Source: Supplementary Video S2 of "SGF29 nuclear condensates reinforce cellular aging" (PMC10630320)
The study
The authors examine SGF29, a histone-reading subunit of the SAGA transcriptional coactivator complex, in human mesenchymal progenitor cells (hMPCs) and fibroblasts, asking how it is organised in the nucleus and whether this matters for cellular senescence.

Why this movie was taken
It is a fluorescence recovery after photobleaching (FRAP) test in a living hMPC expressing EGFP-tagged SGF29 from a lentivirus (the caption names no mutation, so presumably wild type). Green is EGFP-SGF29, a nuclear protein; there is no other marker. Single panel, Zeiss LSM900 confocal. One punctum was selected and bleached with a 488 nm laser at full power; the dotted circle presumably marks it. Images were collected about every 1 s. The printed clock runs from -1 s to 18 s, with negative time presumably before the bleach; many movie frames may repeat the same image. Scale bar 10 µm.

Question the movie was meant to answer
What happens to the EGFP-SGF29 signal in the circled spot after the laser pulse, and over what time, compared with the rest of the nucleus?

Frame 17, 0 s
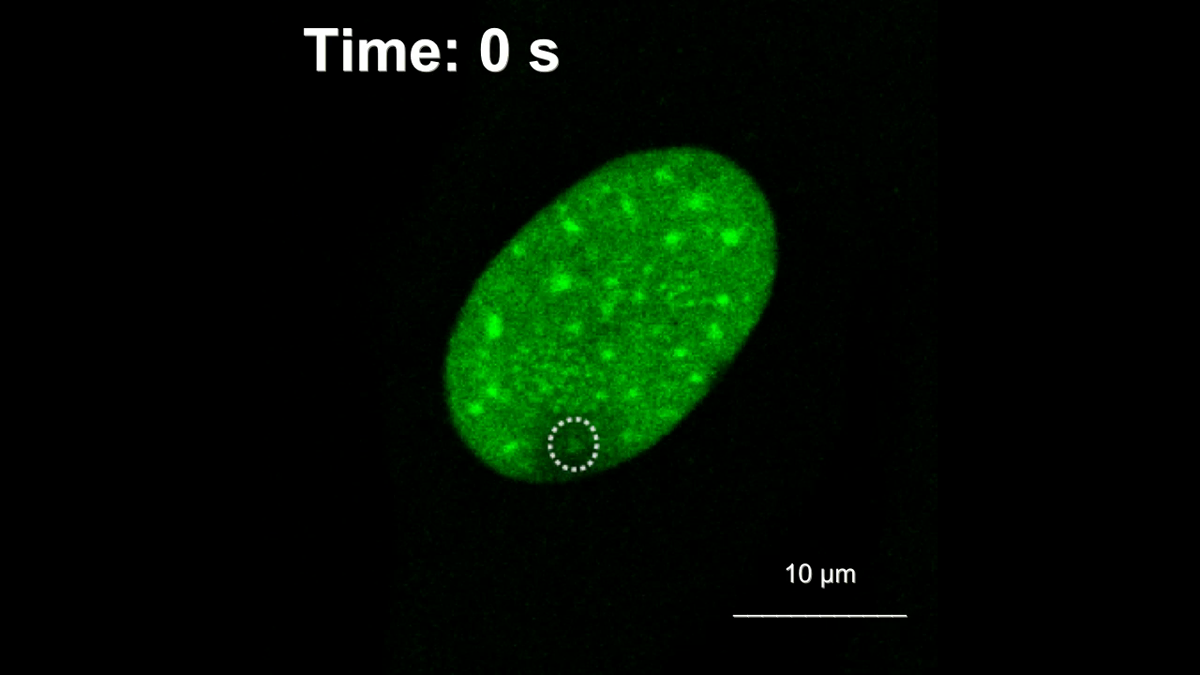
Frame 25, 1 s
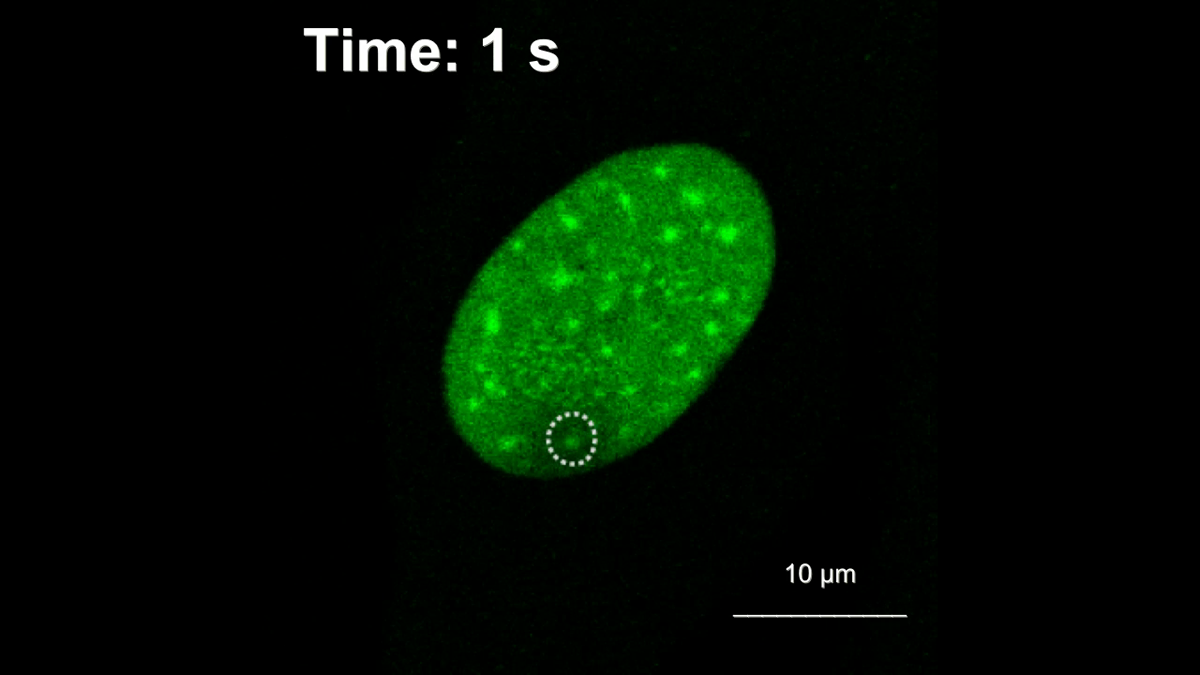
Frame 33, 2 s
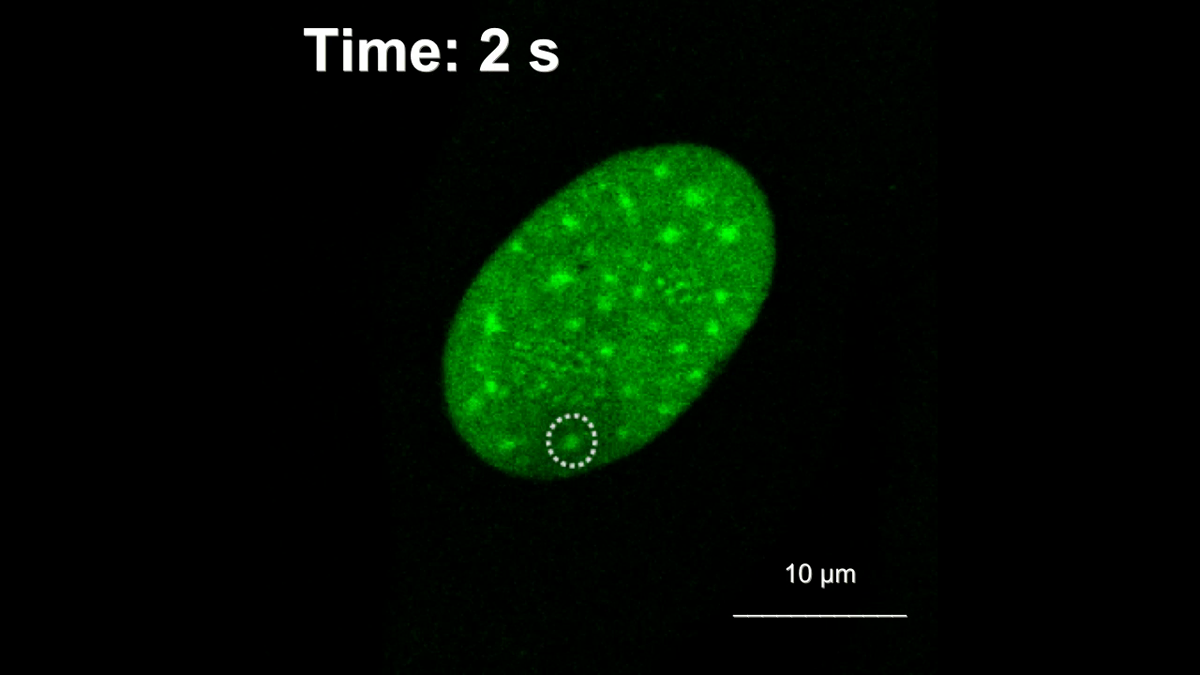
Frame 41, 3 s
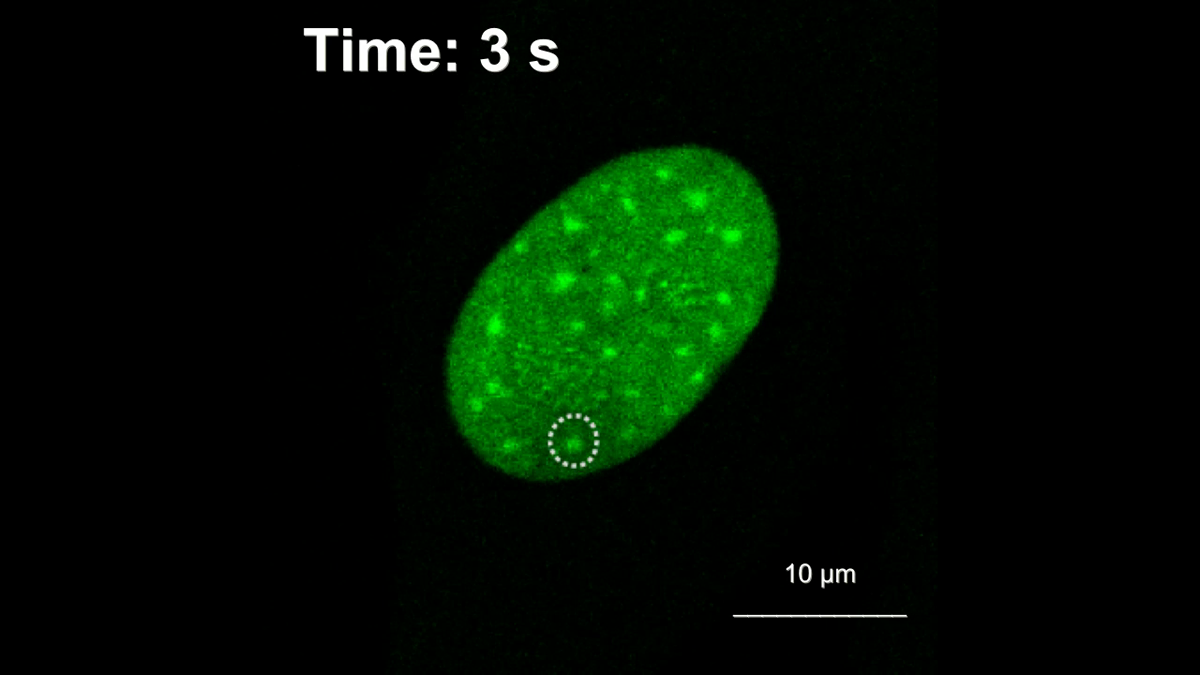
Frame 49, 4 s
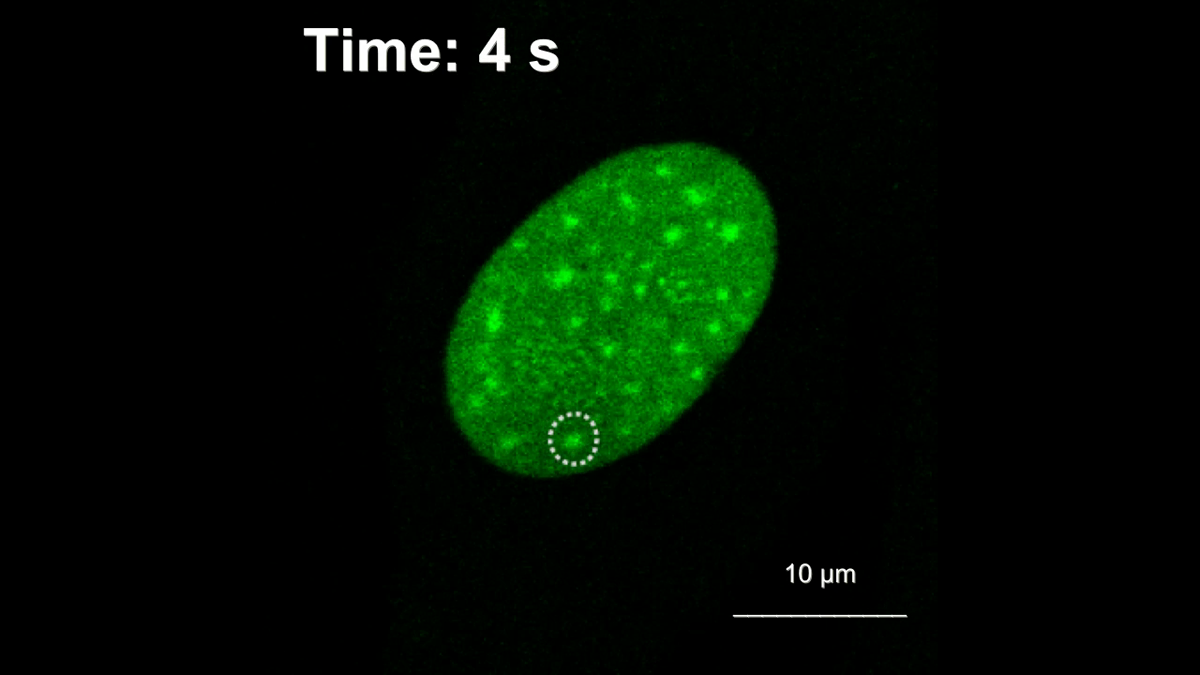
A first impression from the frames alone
The punctum refills in step with its surroundings, so its recovery reports delivery more than SGF29 residence. The circled spot and the adjacent nucleoplasm rise together, with contrast near 1.8 to 1.9-fold at every real time point and a similar time constant near 6 s by the notes' measurements. A punctum that released bleached SGF29 over many seconds would lag behind its refilling surroundings. The half-time would then mostly describe transport across a depleted nucleus. Residence in the punctum is probably about a second or less. A quick FRAP half-time is often read as condensate fluidity, so this matters for interpretation. The saturated pre-bleach core leaves room for a small slow fraction.

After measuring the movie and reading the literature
A bleached nuclear spot refills with its surroundings
In one human progenitor cell, a laser-darkened SGF29 spot and the wide patch of nucleus darkened with it brighten together, so its recovery time mostly reflects protein spreading across the nucleus; in the one kidney-line cell filmed for comparison the spot lags behind its surroundings.

What cannot be settled here comes first. The decisive tests (different bleach sizes, half-bleach, a punctum-free bleach, faster unsaturated imaging) are not in these files. The one available repeat, a HEK293T cell, does not show step-for-step recovery. The claim therefore covers one punctum in one hMPC: 1 of 2 bleached puncta.

The laser darkens more than the circled spot: it leaves a broad shadow over the lower pole of the nucleus. In 22 real images about 0.91 s apart, core and close ring recover with the same time constant, 5.8 s with errors near 0.5 s. Core-to-ring contrast is 1.79 and 1.69 in the first two images and about 1.95 later. Equal bleaching of bound and free protein would preserve contrast at first. The informative part is that the ring then triples without the ratio falling.

A lag model puts residence of the main exchanging pool at no more than about 0.5-1.25 s, and the same method recovers invented lags of 1, 2 and 4 s. The limit leans on the first two images. Swapping them, as their odd intensities suggest may be right, changes little; dropping both leaves the core unconstrained.

The shadow behaves as transport predicts: its half-radius grows from 2.7 to about 4.2 um over eight seconds while the integrated deficit stays the same. A two-dimensional diffusion model fits best near 0.9 um2/s, but imperfectly. Delivery as the cause is inferred.

In the HEK cell the shadow is also present, but the spot nearly vanishes and then regains contrast, from 1.04-1.29 to 1.6-2.1 in about 2-5 s, whichever region or ring is used. The published strip shows the same. The first reader named a contrast collapse as a refutation; here it is met in part, and both delivery and release seem to matter. Fitted residence spans 0.3-3 s, so no single value is claimed. Cell type, punctum size and chance are not separated.

The clipped pre-bleach core leaves room for a small slow fraction in either cell.

The paper plots spot intensity and reads it as rapid exchange. Its puncta-free R207P mutant recovers over similar seconds, consistent with delivery control but confounded by altered chromatin association. The principle is textbook-level caution (also), and SGF29 was already known to recover within about ten seconds. What is new is small: a spot-to-surround measurement for one punctum in each of two cell types.

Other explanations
1. Mixed control, residence ~1 s or more adding to delivery. HEK (1 of 1 cell): favoured, ~70%; contrast collapses and rebuilds, and fits give 0.3-0.75 s or up to 1.0 (core, early images), 0.5-1.5 s (mid and whole spot) and 1.0-3.0 s (shoulder) at display exponent 1, ring tau 1.35-2.2 s. Late core clipping makes all-image core fits unreliable (0.05-0.5 s). hMPC: ~20%; the wider spot accepts 1.0-1.25 s.
2. Slow release of several seconds as the main control in hMPC. Against: rejected in every fit that keeps at least one early image. Not rejected for the core if both are dropped. ~5%.
3. Display scaling, clipping or ring contamination. Against in hMPC: exponent 2.2 and three rings leave the limit at <=0.75 s. Matters for pre-bleach contrast and late HEK cores.
4. Out-of-focus light fills the spot: a minor contribution is not excluded; it would not make the spot twice its ring.
5. Drift or focus: registration and steady control puncta argue against.

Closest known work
Nearest: PMC6942051 (opened), 'FRAP is not a test of liquid-like properties': recovery mixes diffusion and binding; vary bleach size. Same principle, not SGF29.
PMC5599802 (opened): SGF29 and other SAGA/ATAC subunits recover in live nuclei within about 10 s with no detectable immobile fraction. Same protein and time scale; no puncta-versus-surround test in passages read.
PMC9758202 (opened): classical FRAP cannot separate phase separation from clustered binding; half-bleach can.
PMC13645380 (opened): dilute-phase diffusion as one of several rate limits; DNA nanostars.
PMC8580480 (abstract opening only): spatial FRAP theory.
Left as new: only the measured spot-to-surround comparison for one SGF29 punctum in each of two cell types.

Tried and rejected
Phase correlation locked onto noise; replaced. First HEK centring hit the search edge; redone. HEK residence of 1.0-1.25 s from one shoulder region was too precise: other regions and early-only fits span 0.3-3 s, and the shoulder depends on apparent spot size. Exponential fits in shells beyond 2.1 um are unconstrained. The diffusion simulation underpredicts the spot-region recovery at D 0.7 and fits no single D at all times. HEK depletion reaches ~3 um but outward spreading is less clear there. No copy of the localised-cluster binding paper by Sprague was found.

